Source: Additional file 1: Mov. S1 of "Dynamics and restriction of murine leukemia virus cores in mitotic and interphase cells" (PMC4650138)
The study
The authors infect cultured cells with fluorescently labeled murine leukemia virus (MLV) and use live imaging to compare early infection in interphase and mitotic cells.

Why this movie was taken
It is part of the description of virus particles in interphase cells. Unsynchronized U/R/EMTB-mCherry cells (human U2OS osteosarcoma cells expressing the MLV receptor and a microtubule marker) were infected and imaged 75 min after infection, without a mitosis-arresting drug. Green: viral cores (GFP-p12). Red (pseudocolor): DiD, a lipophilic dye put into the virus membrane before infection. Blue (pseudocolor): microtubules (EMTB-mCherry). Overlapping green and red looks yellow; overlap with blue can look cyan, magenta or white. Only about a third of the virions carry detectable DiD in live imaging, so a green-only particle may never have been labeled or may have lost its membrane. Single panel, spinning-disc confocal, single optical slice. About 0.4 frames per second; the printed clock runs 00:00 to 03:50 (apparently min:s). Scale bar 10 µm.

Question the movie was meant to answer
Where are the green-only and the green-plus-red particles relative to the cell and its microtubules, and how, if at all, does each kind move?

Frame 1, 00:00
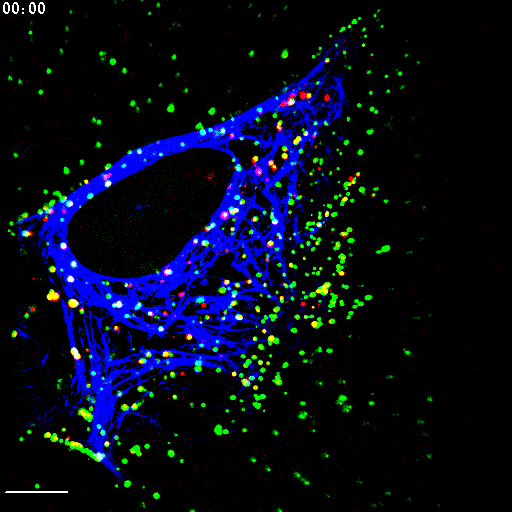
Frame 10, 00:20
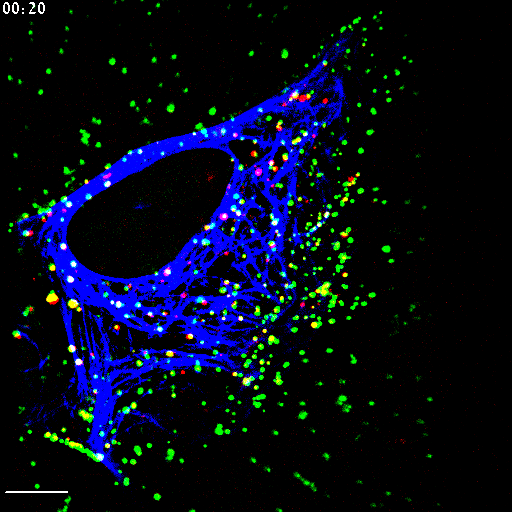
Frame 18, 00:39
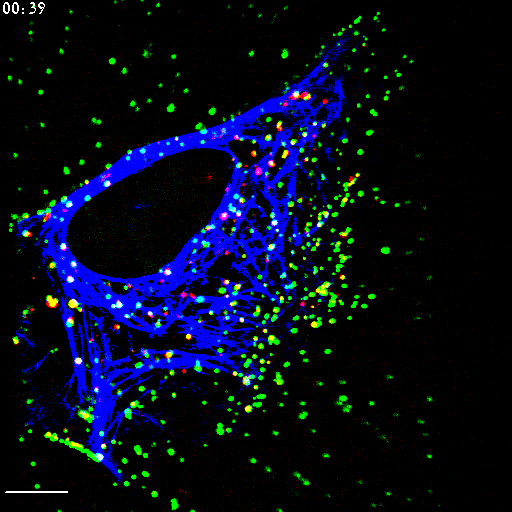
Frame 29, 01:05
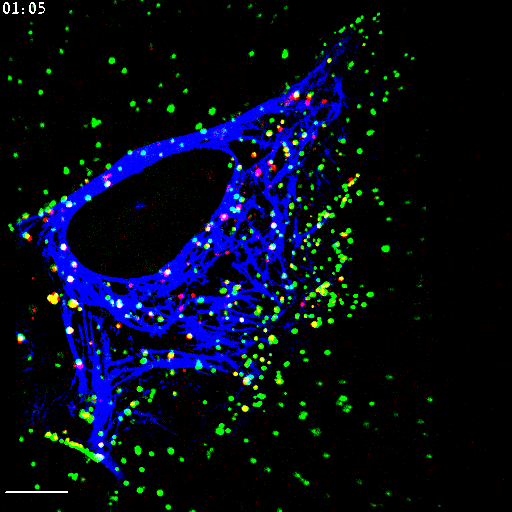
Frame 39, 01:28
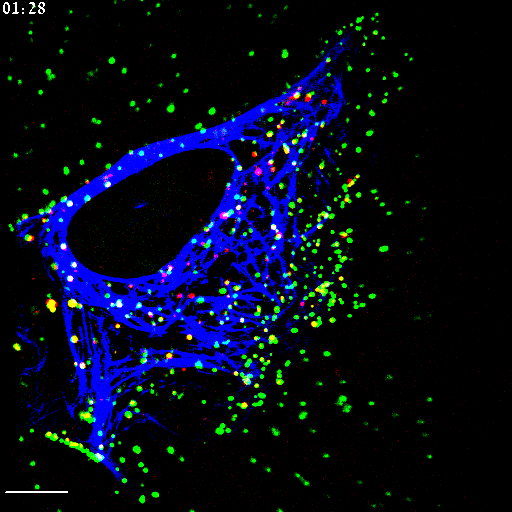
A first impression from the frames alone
DiD-positive virus is over-represented in the cell and under-represented outside it, relative to the stated one-third labelling. Seen: by the summary's estimates, about half of the cores among the microtubules overlap DiD, but fewer than a tenth of those well away from them. Background: only about a third of virions carry detectable DiD. If entry ignored labelling and fusion removed DiD, cells should show fewer double-positive cores than glass, the reverse of what is seen. Inference: (a) several virions per endosome raise the chance that a spot shows DiD; (b) many core-only particles on glass are not intact virions, for example naked cores or GFP-p12 debris; (c) DiD marks a fraction that is taken up better; or (d) DiD moves between membranes inside shared endosomes. Each would change how 'core-only' is read as 'uncoated'.

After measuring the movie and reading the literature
Glass-bound virus looks dye-free; virus in cell does not
In this one cell at 75 minutes, virus spots among the microtubules often overlap the membrane dye while spots on distant glass almost never visibly do, but the display hides weak dye signals and the cause (detection limit, dye pooling in endosomes, or damaged particles on glass) is not settled.

The cause of this contrast cannot be tested with the displayed 8-bit movie: it needs raw z-stacks at matched focus, bleed-through controls, and envelope staining of glass-bound spots.

What is seen is clear. In frame 1 of this single cell, 159 of 256 virus spots in the microtubule area overlap the membrane dye DiD, against 0 of 34 on well-lit distant glass. Over ten frames it is 59% against 0%, with 17% expected by chance in the cell. Drift, thresholds, light field and coarse brightness matching do not remove it. Two points count against the first reader: the microtubule-poor margin is 35% positive, which is not depleted, and the paper counts 30% in the cell where my looser criterion gives 59%.

The comparison with 'one-third labelled' is unsafe because red is clipped to zero in most pixels. Pooling the movie, 15/42 static glass spots rise above empty control sites, but only 8/42 (19%) do so in both halves; beyond 60 px it is 12/30 and 6/30 (20%), against 0-0.25% of controls. So some glass spots do carry faint persistent red. It favours spots bright in GFP, so bleed-through or clumps may contribute, and it does not recover the full third. The median glass signal is close to background, far below the cell. In the 24 h movie, glass is again 0/296 by threshold, and 4/30 and 2/21 static spots pass the strict test.

In the cell, the DiD fraction rises with depth from the array edge (51, 61, 68%), as do red-only spots (9, 16, 28%), and transferrin images show DiD-only and mixed endosomes. This suggests that virions and dye-bearing vesicles pool in endosomes, the first reader's (a). Pooling itself was not tracked. Dye exchange (d) cannot be separated from it. Damaged particles on glass (b) remain a serious rival: a hand count of the paper's 5 min panel gives only about 3/32 on glass, although the text says the glass and membrane fractions were similar. Related work finds similar capsid overlap on glass and in cells, which does not show that an envelope is present. Preferential uptake (c) has little support.

I put detection floor plus pooling at about 50% and damaged glass particles at 25%. The paper shows the contrast in Fig. 1b without counting glass at 75 min. Known dye behaviour makes this an ordinary caution: in this movie, green-only means 'no DiD above the display floor', not 'uncoated'. Nothing wider than one cell at 75 min is claimed.

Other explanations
Non-intact particles on glass (naked cores, GFP-p12 debris), about 25%: for, 0/34 passing and median glass red near background; my hand count of the paper's 5 min panel is only about 3/32 on glass, below one-third (p=0.002). Against, the paper says glass and membrane fractions were similar at 5 min; weak red on some glass spots; similar p12-capsid overlap on glass and in cells for related virus (this does not test for an envelope). 
Dye lost from glass-bound virions between 5 and 75 min, about 10%: 3/32 against 0/34, p=0.11, different fields. 
Preferential uptake of DiD+ virions, about 5%: the paper's similar attachment and only 1.3-fold infectivity argue against; not tested here. 
DiD transfer in shared endosomes, about 10% as main cause: cannot be separated from pooling; no acquisition event was tracked. 
Uneven illumination: the right edge is dim, but left/top glass with normal red noise is 2.4% positive beyond 25 px. 
Chance overlap: 17% cannot give 59%.

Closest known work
Nearest: PMC4650138 (source, opened): same movie, displays the contrast in Fig. 1b and states partial labelling and endosomal DiD. Left as new: the 75 min glass count (0/34) and the sub-threshold check. PMC10510587 (opened, passages): DiD-labelled HIV pseudovirus, about 70% triple-labelled on coverslips; DiD stays punctate after endosomal fusion; no glass-versus-cell fraction. PMC5699187 (opened, passages): lipophilic dyes reach cells without vesicles. PMC3531515 (opened, passages): about 80% p12-capsid overlap in cytoplasm, similar on glass; no DiD. PMC4065388 (opened, passages): non-trafficking particles suggested to lack Env; no DiD.

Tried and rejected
My first reading, that a third of glass virions carry hidden dye, was rejected: alternate-frame agreement (0.97, 0.81) does not exclude passing particles, and the first/second-half test leaves 19-20%, biased to bright GFP. Also tried: three red thresholds and averaged frames, local shifts, GFP matching and noise maps, lit-glass subsets and depth zones. The 24 h part of a check crashed and the in-cell motion comparison never ran; the 24 h counts were rerun. Red centroids at passing glass spots sit about 0.8-1 px from GFP, inconclusive.

